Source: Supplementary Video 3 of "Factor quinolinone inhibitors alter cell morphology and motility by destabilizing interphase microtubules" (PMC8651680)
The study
The authors work with FQI1, a small molecule first characterised as an inhibitor of the transcription factor LSF, and test what it does to microtubules, cell shape and cell movement in two telomerase-immortalised, non-cancer human cell lines outside mitosis: fetal hepatocytes (FH-B) and retinal pigment epithelial (RPE) cells.

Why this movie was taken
It is the vehicle control of a pair of FH-B cell-tracking movies. Sparsely seeded FH-B cells were held around G1/S with 2 mM thymidine overnight, treated for 1 h with 0.01% DMSO (no FQI1), then stained for 10 min with NucSpot Live 650, a live-cell nuclear dye (shown in grey), with the DMSO kept on. Only nuclei are meant to be labelled; cell outlines are not. Single panel, 20x objective, one frame every 2 min for 2 h; timestamp in hours:minutes, with 00:00 the start of imaging. The asterisk denotes the cell chosen for a figure. Scale bar 50 µm. The treatment is not printed in the frames; it is taken from the movie number.

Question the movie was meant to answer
How, and how far, do individual FH-B nuclei move over 2 h in vehicle, as the baseline for comparison with FQI1-treated cells?

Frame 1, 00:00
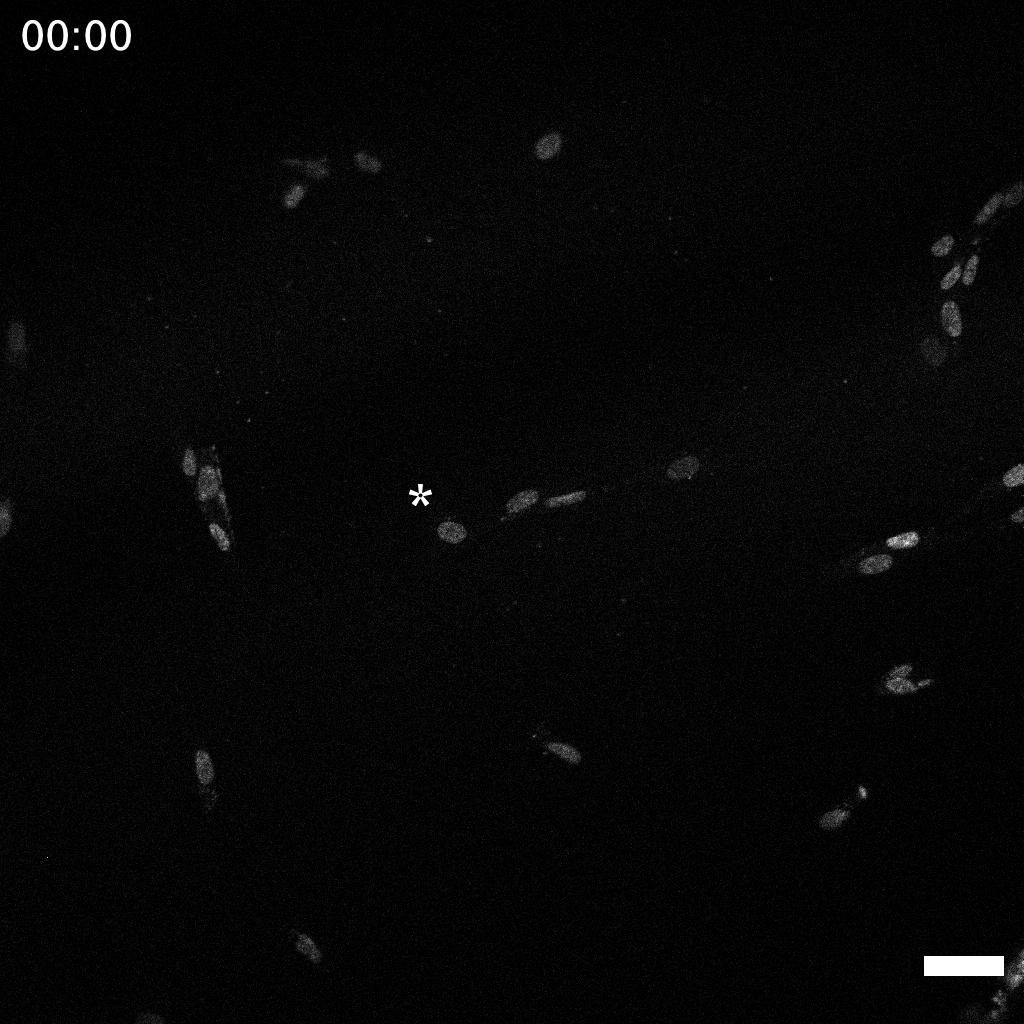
FH-B fetal hepatocytes crawl as single cells or loose strings, and here each is tracked by its nucleus, the cell's largest cargo. In migrating cells generally, actin pushes the front out, myosin contracts the body, and LINC complexes couple the nuclear envelope to actin and to microtubules, whose motors help position the nucleus and whose array helps keep the cell polarised. A nuclear track therefore mostly reports cell travel, with some shifting or turning of the nucleus inside the cell. These cells received only DMSO, so their microtubules should be undisturbed, giving the baseline against which FQI1 will be judged.

About thirty nuclei are scattered over a field roughly 640 µm wide. Most are smooth ovals some 16–24 µm long with evenly stained chromatin and no clear mitotic figures, which fits interphase cells held near G1/S by thymidine. Many are elongated, and several lie end to end in rows, as beside the asterisked cell and in the group at the right; the unseen cell bodies are probably stretched along the same axes. Faint dye beside some nuclei outlines bits of cytoplasm, and a few clustered or irregular nuclei may be overlapping or unhealthy cells. Orientation alone cannot show which cells are moving, or which way.

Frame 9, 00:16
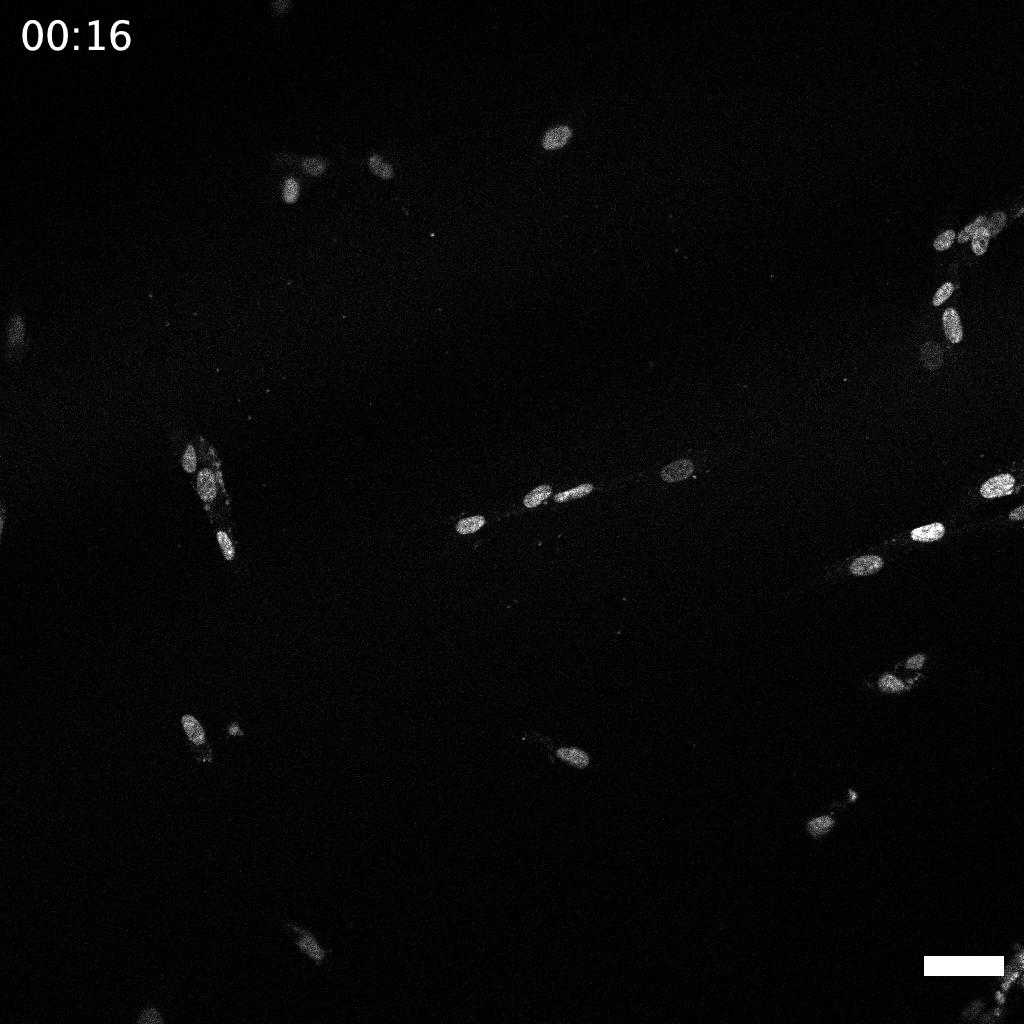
The FH-B cells are actively motile in vehicle, each choosing its own direction. Nuclei travelled roughly 1–25 µm in 16 min while specks on the substrate stayed put, so this is cell movement and not stage drift. The fastest, the isolated cell at lower left, moved about 25 µm (about 1.5 µm/min) along its nuclear long axis, with faintly stained cytoplasm behind it, probably its rear being pulled in.

Within the rows, cells seem to use the same axis in both directions. The asterisked cell's nucleus advanced about 12 µm toward its neighbours, turned into line with the row and narrowed from about 13 to 10 µm across, while the far cell drifted back toward them. In the right-hand group, two adjacent nuclei separated in opposite directions, and the faster one headed toward a bright nucleus coming the other way. Such two-way traffic suggests guidance by neighbours' processes without a shared direction. The irregular cluster has opened into two nuclei, supporting overlap. A small stained body appeared beside the lower-left cell at about 00:10, blurred and then sharp within 2 min, so it probably came into focus there and was not seen being shed. Nuclear signal rose broadly, most likely because NucSpot is still loading, and no mitosis is visible.

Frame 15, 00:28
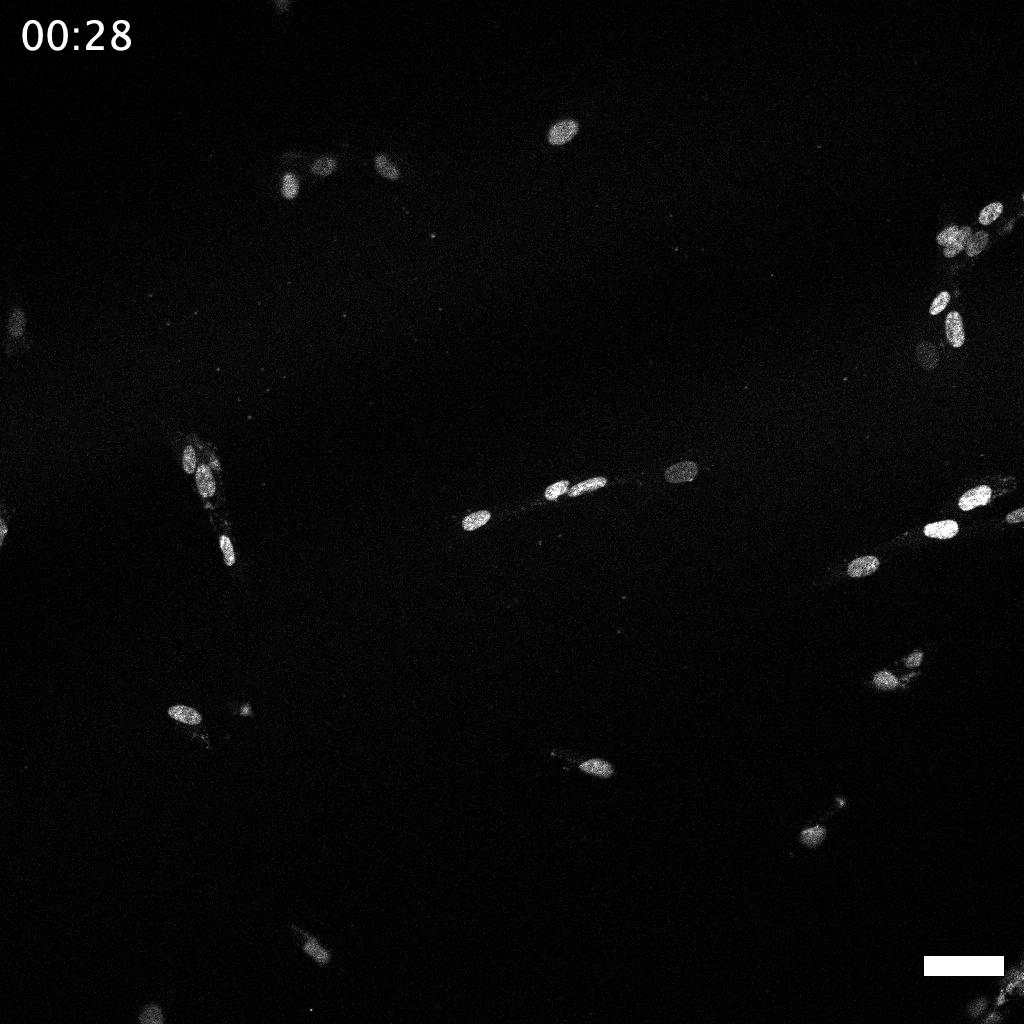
FH-B cells keep crawling at about 1–1.5 µm/min at their fastest, but individual cells change speed and heading. The lone lower-left cell slows to about 0.8 µm/min while its nucleus swings some 40° off its earlier axis, so it is probably repolarising; that rotation alone does not prove the cell turned. The isolated lower-centre cell speeds up to 1.3 µm/min, its stained cytoplasm following behind, consistent with coordinated front advance and rear retraction.

In the central row, all four nuclei now move the same way, the middle two by 10–12 µm and the end ones by 3–5 µm, so the two-way traffic I described there has not lasted. In the right-hand group it continues: two bright nuclei converge by about 24 µm. In the upper-right cluster, a nucleus moves about 19 µm outward while a dimmer one passes it inward. Their images overlap, so these cells probably slide over or under each other. No mitosis is visible.

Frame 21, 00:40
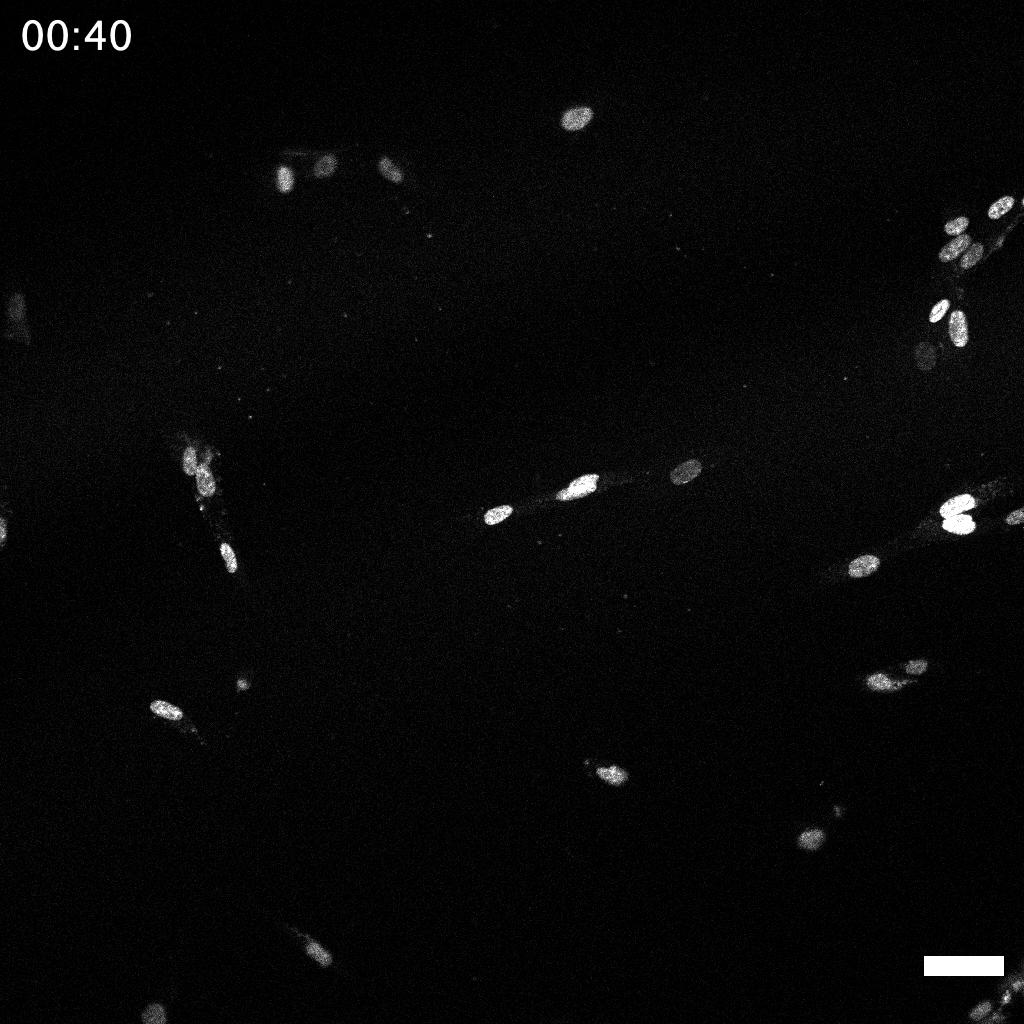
FH-B cells that meet draw level or overlap instead of stopping. In the right-hand group, the two nuclei converging head-on each advance about 12 µm and now lie side by side, their neighbour nearly still. In the central row, the rounder middle nucleus travels roughly 18 µm onto and past the centre of its elongated partner, which appears to slip back several micrometres, so the shared direction there has broken down. Their summed dye makes a brighter patch, not one larger nucleus. The upper-right stack separates into distinct, intact nuclei, also favouring sliding over fusion; without outlines, who lies on top is unknown.

The lone lower-left cell creeps for about 8 min, then speeds to roughly 2 µm/min along its new nuclear axis with cytoplasm trailing, supporting repolarisation. In the lower-centre cell, the stained tail closes about 22 µm while its nucleus advances 11 µm, as expected if adhesions release and actomyosin pulls the rear in. Motility remains intermittent, cell by cell, with no visible mitosis.

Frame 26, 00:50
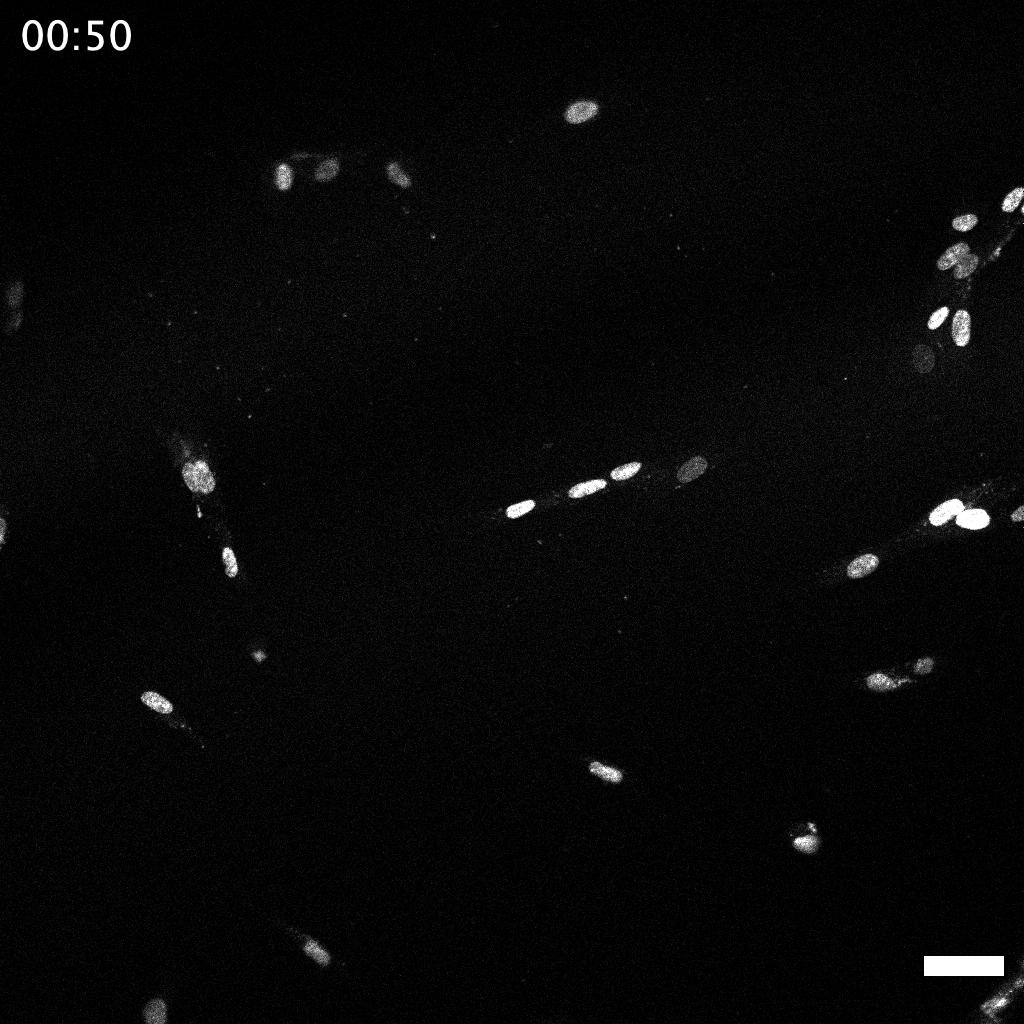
FH-B cells complete their passages, and the central row again moves one way, each cell at its own speed. The overtaking nucleus slides clear of its partner and advances about 25 µm (about 2.5 µm/min), the fastest run so far, while the elongated partner, which had slipped back, follows by about 8 µm and the rear cell by 15 µm. Two intact nuclei emerge, confirming overlap rather than fusion. This looks like overtaking along a shared path, probably one cell crawling beside or over another; a nucleus shifting forward within its cell could add to the speed.

In the right-hand group, the side-by-side nuclei continue 8–10 µm in opposite directions, so contact has not stopped them. A third passage begins in the left-hand row, where the small upper nucleus slides about 10 µm down until it lies beside and partly over or under its larger, nearly still neighbour.

The lower-centre cell turns back: its nucleus stops at about 00:44 as the last of its stained tail draws in, then returns about 6 µm along its old path. Toward the lower right, stained material closes about 19 µm on a nucleus that moves only about 4 µm, consistent with a rear contracting without matching cell advance. The lone lower-left cell slows to about 0.8 µm/min without a marked turn. No mitosis is visible.

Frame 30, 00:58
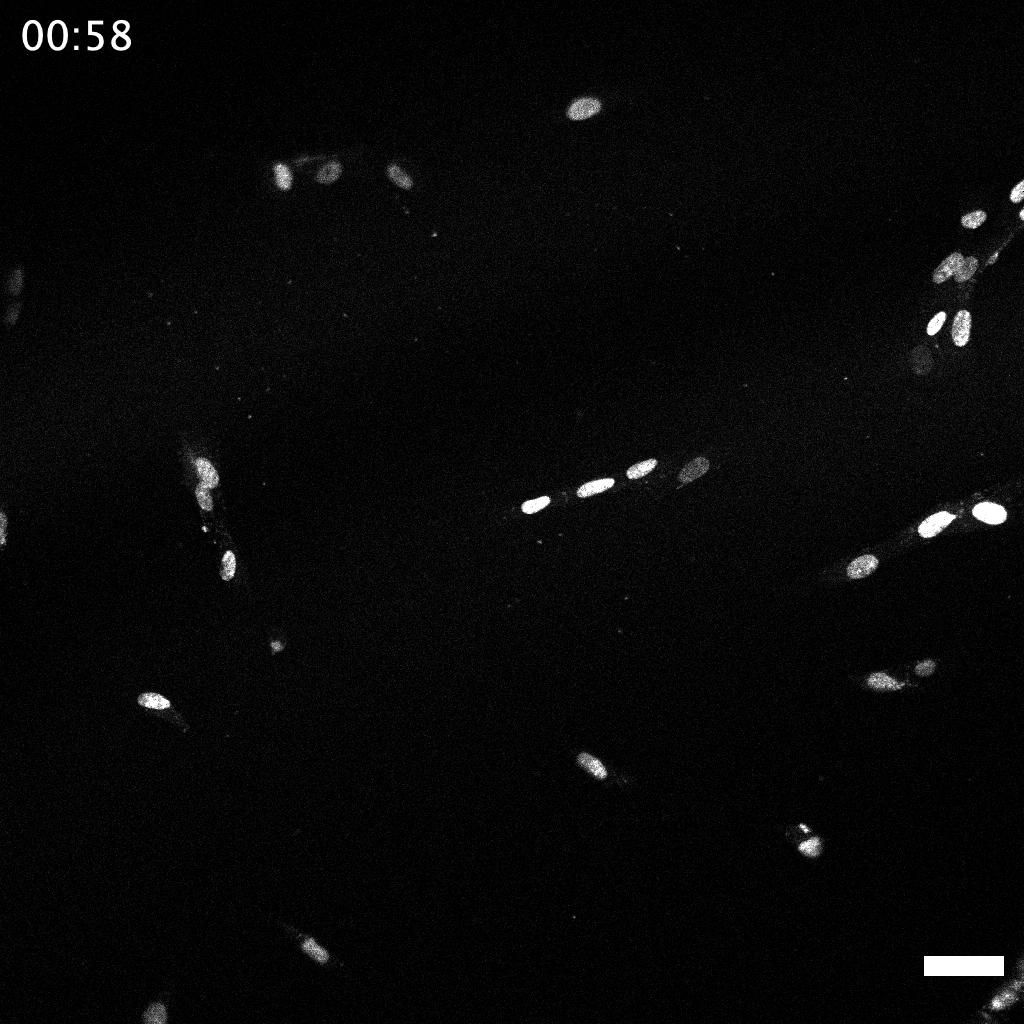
FH-B cells that met are now moving apart, so contact neither stops nor fuses them. In the right-hand group the two passing nuclei each travel about 10 µm in opposite directions, taking their centres from about 17 to 34 µm apart. One tapers toward the cell it has just passed, perhaps deformed by surrounding cytoskeletal tension. In the left-hand row the small nucleus moves about 15 µm, comes out beyond its larger neighbour and now lies below it, so the two have changed order; both stay intact.

The central row keeps its shared direction but slows: the leader drops from 2.5 to about 1.3 µm/min, the rear cell matches it and the elongated cell makes 5 µm. The dim cell ahead barely moves, so the gap closes.

In the lone lower-left cell, the stained tail shortens by about 14 µm while the nucleus creeps only 2 µm and turns slightly; rear retraction continues with the nucleus nearly stalled. The lower-centre cell covers about 9 µm on its way back, and stained cytoplasm now trails on the side that used to be its front. The cell has therefore swapped front and rear. No mitosis is visible.

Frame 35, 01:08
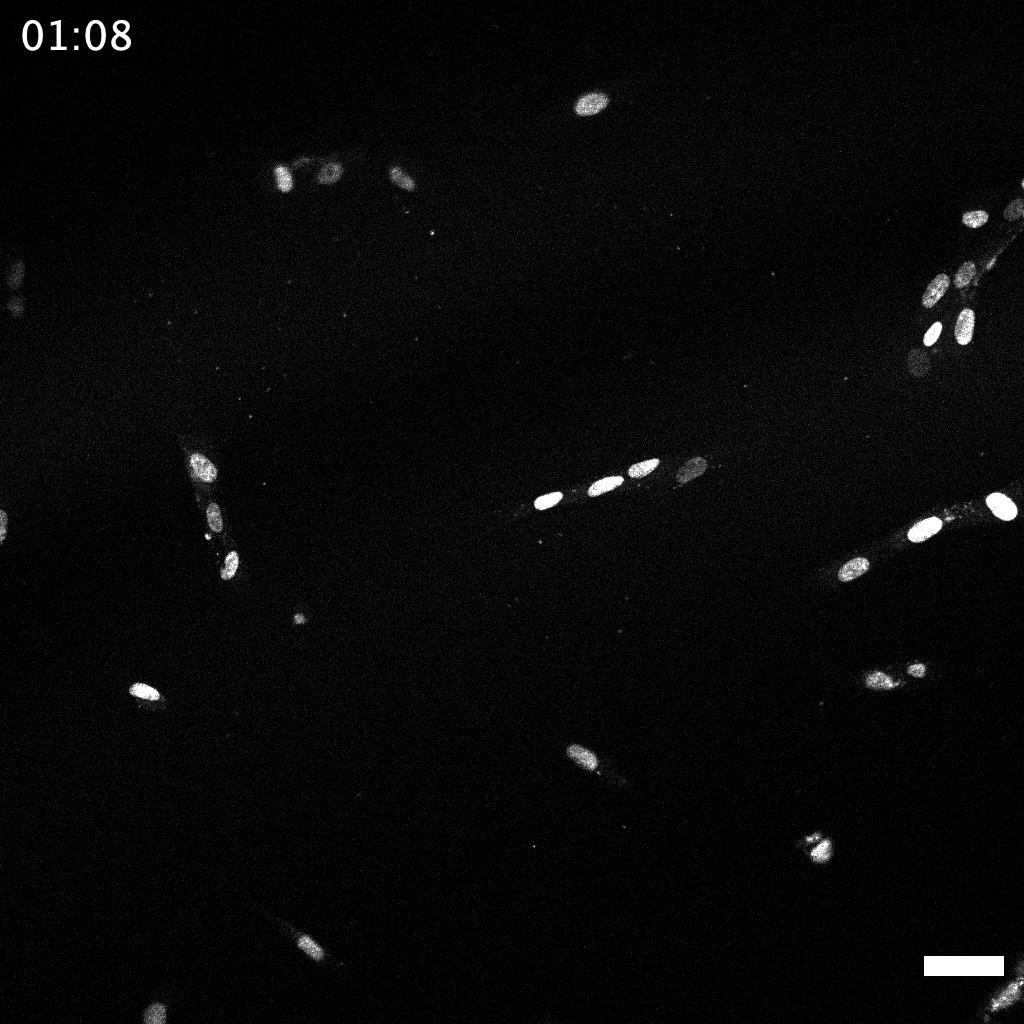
FH-B cells go on separating after contact, while the central row bunches up. The row's leader, after its fast run, has almost stopped behind the nearly stationary dim cell, yet the elongated cell and the rear cell advance about 6 and 8 µm. The stall probably reflects local crowding, though a spontaneous pause would look the same.

In the right-hand group the passing nuclei are now about 50 µm apart. The tapered nucleus has become a smooth oval again, so its deformation was temporary, and the other has rotated roughly 30–40°. In the upper-right cluster a nucleus slides about 17 µm clear of its neighbour. In the left-hand cluster the displaced nucleus moves another 13 µm, widening its separation from its former partner.

The lone lower-left cell's nucleus stays nearly still for about 4 min, then advances about 8 µm as its stained tail draws in. Nuclear advance thus resumes after rear retraction had already begun, as expected if rear release frees the cell body to move. No mitosis is visible.

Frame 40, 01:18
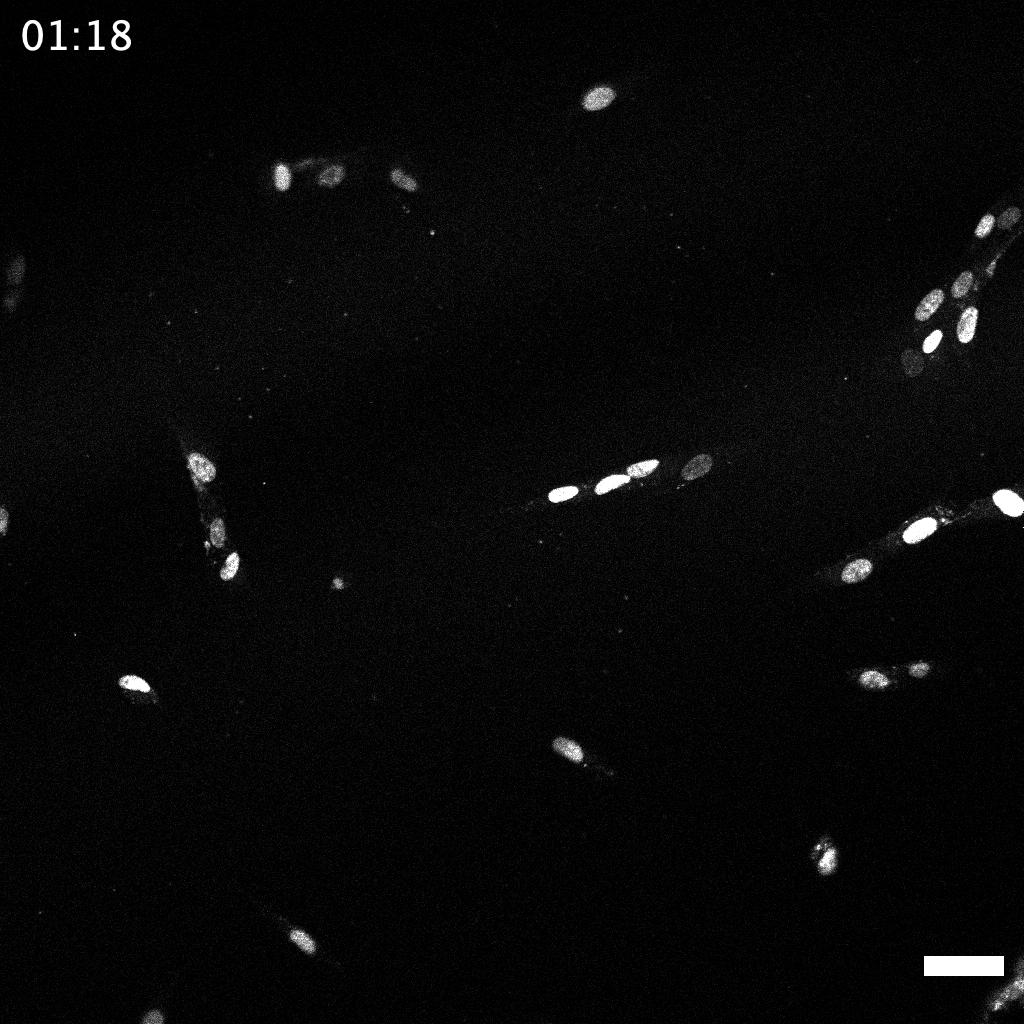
FH-B cells keep moving independently, even within rows. In the central row the leader's nucleus stays stopped although the dim cell ahead moves off by about 4 µm. This weakens my suggestion that crowding in front caused its stall and makes an intrinsic pause more likely. The elongated cell advances 4–5 µm until its nucleus abuts the leader's, and the rear cell gains about 10 µm.

In the right-hand group, separation slows to 3–5 µm per cell. In the upper-right cluster, several nuclei move 5–10 µm down along the group, while the outermost bright nucleus turns about 50° into line with it, most of the turn and a 6 µm shift coming in a single 2 min step, as if its cell had let go on one side. In the left-hand row, the nucleus that had passed its larger neighbour moves about 8 µm on toward the stationary lower cell.

The lone lower-left cell and the returning lower-centre cell keep crawling at about 0.9 µm/min. The small stained body travels steadily at about 3 µm/min, faster than any nucleus; it could be a motile cell fragment or something drifting, so it should not count as baseline nuclear motility. No mitosis is visible.

